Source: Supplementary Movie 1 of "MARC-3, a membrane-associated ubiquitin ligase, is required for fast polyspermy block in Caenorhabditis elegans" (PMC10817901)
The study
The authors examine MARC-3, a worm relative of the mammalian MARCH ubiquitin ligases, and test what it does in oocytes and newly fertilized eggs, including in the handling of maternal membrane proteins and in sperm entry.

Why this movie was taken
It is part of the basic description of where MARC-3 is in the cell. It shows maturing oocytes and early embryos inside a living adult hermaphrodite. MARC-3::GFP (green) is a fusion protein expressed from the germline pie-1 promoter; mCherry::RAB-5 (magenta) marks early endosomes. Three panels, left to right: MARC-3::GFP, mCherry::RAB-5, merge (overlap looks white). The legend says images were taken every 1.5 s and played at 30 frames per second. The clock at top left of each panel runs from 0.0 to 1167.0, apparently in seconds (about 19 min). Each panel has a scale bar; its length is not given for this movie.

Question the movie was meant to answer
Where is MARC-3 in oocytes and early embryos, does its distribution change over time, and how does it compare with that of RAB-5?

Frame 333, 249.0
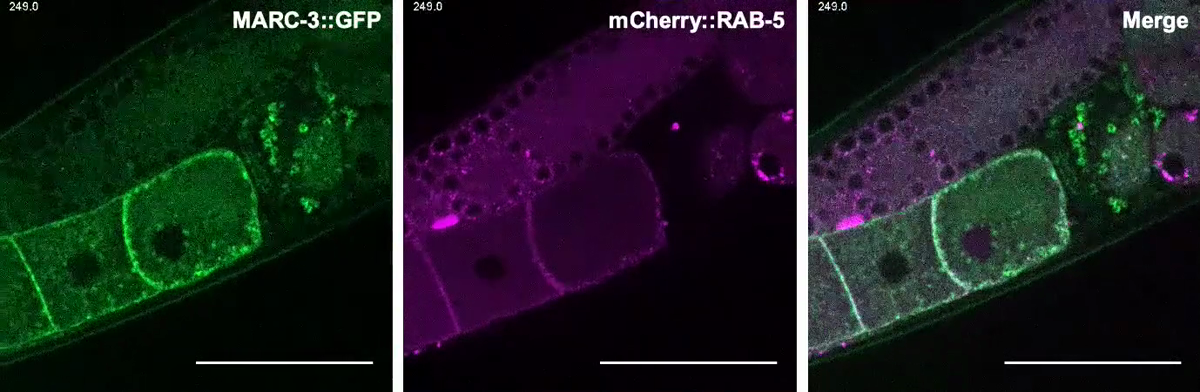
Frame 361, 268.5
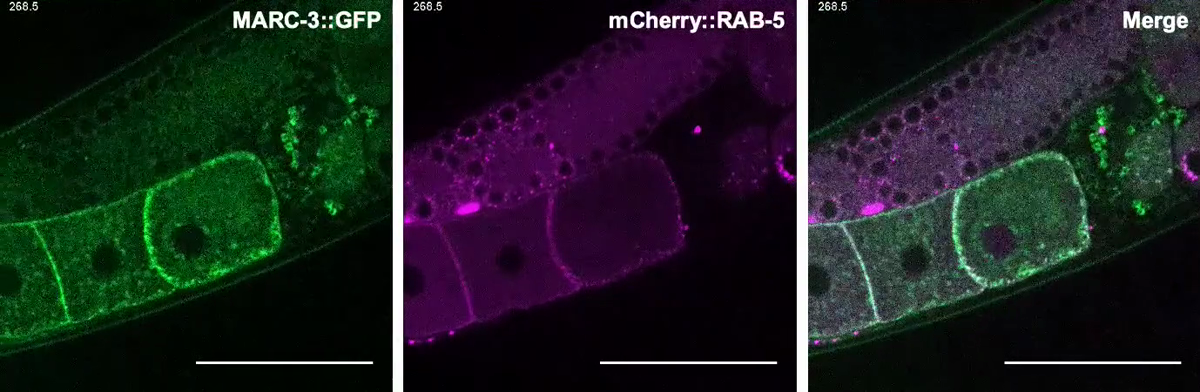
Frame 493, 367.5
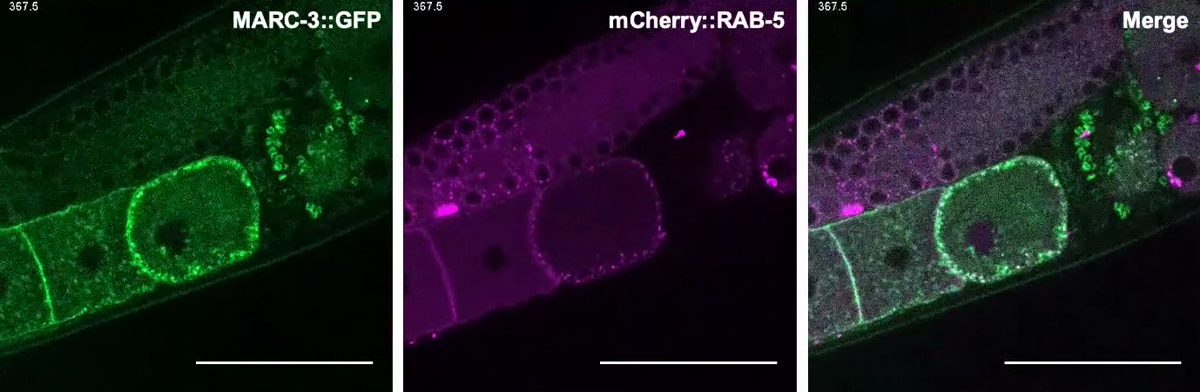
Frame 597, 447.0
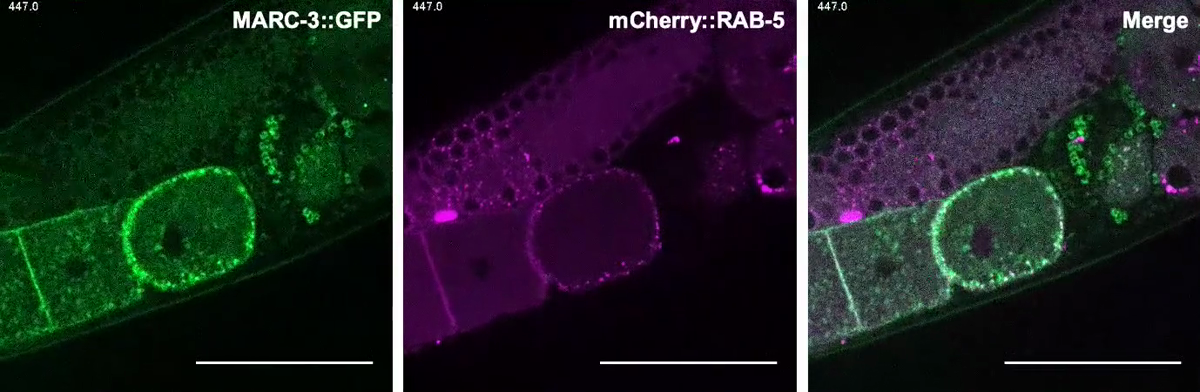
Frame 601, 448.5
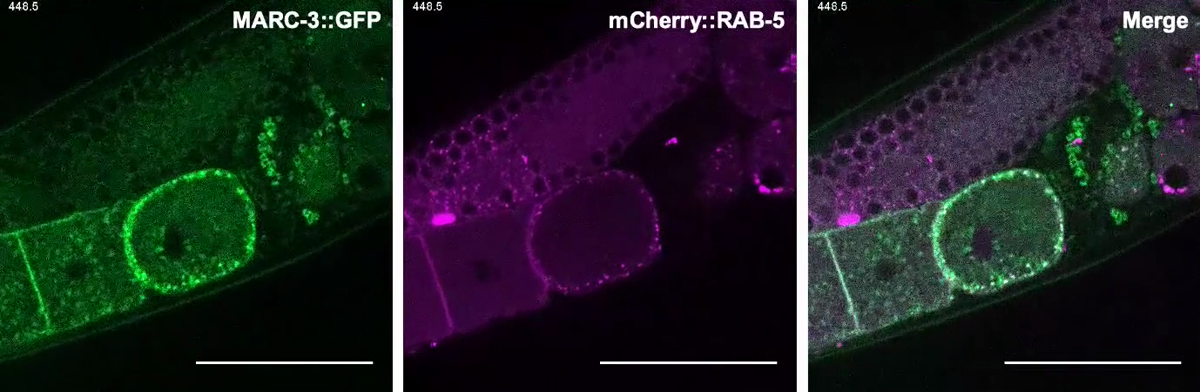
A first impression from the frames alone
MARC-3 and RAB-5 regroup into shared cortical beads before ovulation. The frames show the fairly even MARC-3 and RAB-5 lining of -1 breaking into beads from about 300 s. By about 430-450 s many beads carry both markers, while the cell is still in the queue and the -2/-3 border stays a smooth line. The cell does not enter the presumed spermatheca until minutes later. If these beads are early endosomes, the trigger for moving MARC-3 off the surface would be the maturation or cell-cycle programme, not sperm entry. Membrane folding as the cell rounds and shrinks in cross-section could also bead a membrane that carries both proteins.

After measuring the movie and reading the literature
Egg surface protein gathers into spots before ovulation
In the one maturing worm egg filmed, the surface protein MARC-3 and the early-endosome marker RAB-5 gather into shared spots at the edge of the egg minutes before ovulation, which fits what the paper's own model already says for MARC-3.

In the only oocyte that matures in this movie (1 of 1), RAB-5 and MARC-3 gather into shared beads at the surface before ovulation. The tests that would show why (blocking endocytosis, spermless animals, a neutral membrane marker in the same cell, more animals) cannot be run on these files.

I traced the outline in 220 kept frames. From about two to three minutes until separation near eight minutes, bead amplitude rises nearly twofold for MARC-3 and almost threefold for RAB-5. The two patterns are unrelated at first (correlation -0.04), share structure by 150-225 s (0.29-0.39), and mostly reach 0.44-0.48 after 300 s, with a dip to 0.25 at 375-413 s (null 0 +/- 0.1). The -2/-3 border in the same frames, from 270 s, neither beads nor correlates positively.

Several measurements limit the first description. MARC-3 is already punctate at clock 0, with relative beading close to its late whole-rim value; those puncta lack RAB-5, and the rim smooths before beading again. Shared structure begins earlier than 300 s. The border with -2 does not show the MARC-3 change. MARC-3 does not leave the rim in this window: its signal rises, and the level between beads on the free surface holds. The movie shows gathering, not removal.

I favour early endosomes building up at the cortex during maturation (about 70%). RAB-5 already fills the -1 nucleus at frame 1 but not the -2 nucleus, and the immature -2 oocyte gains no such beads when later deformed (by eye). Folding is the main rival. GFP::PH in Movie 2, in one marc-3 mutant oocyte, is smooth around separation, but it is partly near saturation, grows less even later, and misses earlier rounding. Arrival of internal MARC-3 instead of uptake from the surface remains open. Beads come minutes before spermatheca entry, so sperm entry is not needed for their start in this egg; a maturation trigger is inferred.

The source paper already states the biological point. Its introduction places MARC-3 internalization during maturation and ovulation, Fig. 8 draws it before fertilization, and RME-2 is reported in endosomes just before fertilization. Fig. 3 and Supplementary Figs 5 and 6, which show this experiment, were opened; they are stills. What is left is the order and size of the change in one cell, a small refinement.

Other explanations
1. Folding or compaction of membrane as the cell rounds: ~15% as main cause. Against: perimeter in section falls ~16% (462 to 386 px) while rim mean rises ~60% (MARC-3) and ~100% (RAB-5). GFP::PH in Movie 2, matched for pixel scale and with noise added, gives CV 0.07-0.08 in its first ~45 s, roughly 110 to 65 s before marked sperm contact. For it or limiting the test: PH CV then rises to 0.09-0.15, with folds and outline errors that I could not separate; some PH pixels are near saturation, which flattens CV; it is a marc-3 mutant, one oocyte, and earlier rounding was not filmed; shrinkage in the third dimension is unknown.

2. Pre-existing internal MARC-3 puncta (Golgi, recycling) delivered to the cortex instead of uptake from the surface: open, ~25% as a contributor; can coexist with the main reading. It fits the rising rim signal and the early puncta without RAB-5.

3. Focus, motion, bleaching or compression: ~3%. Motion is worst early, when beading is not highest in RAB-5 overlap, and the -2/-3 border is unchanged. Early motion between channel exposures could still lower the first correlations in the radial direction.

4. Bleed-through: unlikely, since early MARC-3 puncta are not mirrored in RAB-5 and the -2/-3 border correlation is near zero or negative.

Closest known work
PMC10817901 (source; opened): nearest. Same: MARC-3 taken in during maturation, and MARC-3 on RAB-5 endosomes. Left as new: only the order and size of the change in one oocyte (shared beads by ~150-220 s, rim signal of both markers rising, before separation).

PMC7520124 (opened): endogenous CAV-1::GFP stays on the membrane through meiosis I and is gone by meiosis II. Also loss of an egg surface protein, but later, and without MARC-3 or RAB-5.

Not opened, abstracts only: PMC9477739 (F-actin condensates at the oocyte cortex; actin, not membrane), PMC3335856 (RAB-5 and embryonic cortex), PMC2744924 (clathrin endocytosis in oocytes). Sato et al. 2006 and 2008 appear only as references in a check and were not read, so earlier reports there are not excluded.

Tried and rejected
- Onset at ~300 s: replaced by ~150-220 s for shared structure.
- 'Fairly even' MARC-3 rim at the start: rejected, CV 0.27-0.29 at clock 0.
- -2 as a second maturing oocyte: its nuclear shadow in RAB-5 fades (ratio 0.21 to 0.68 by frame 601; invisible at 700-799) but returns by frame 901, which fits loss of focus, so not counted.
- PH control after about its frame 32: CV rises to 0.09-0.15 with outline jumps and folds; not used as evidence for smoothness.
- -2/-3 border before ~270 s: tracker on the wrong feature, discarded.
- Frames after ~650: outline follows the neighbour.
- Radial profiles: peak stays within ~1-2 px of the rim, so vesicle and membrane patch cannot be told apart.
- Seven literature searches found no closer paper.

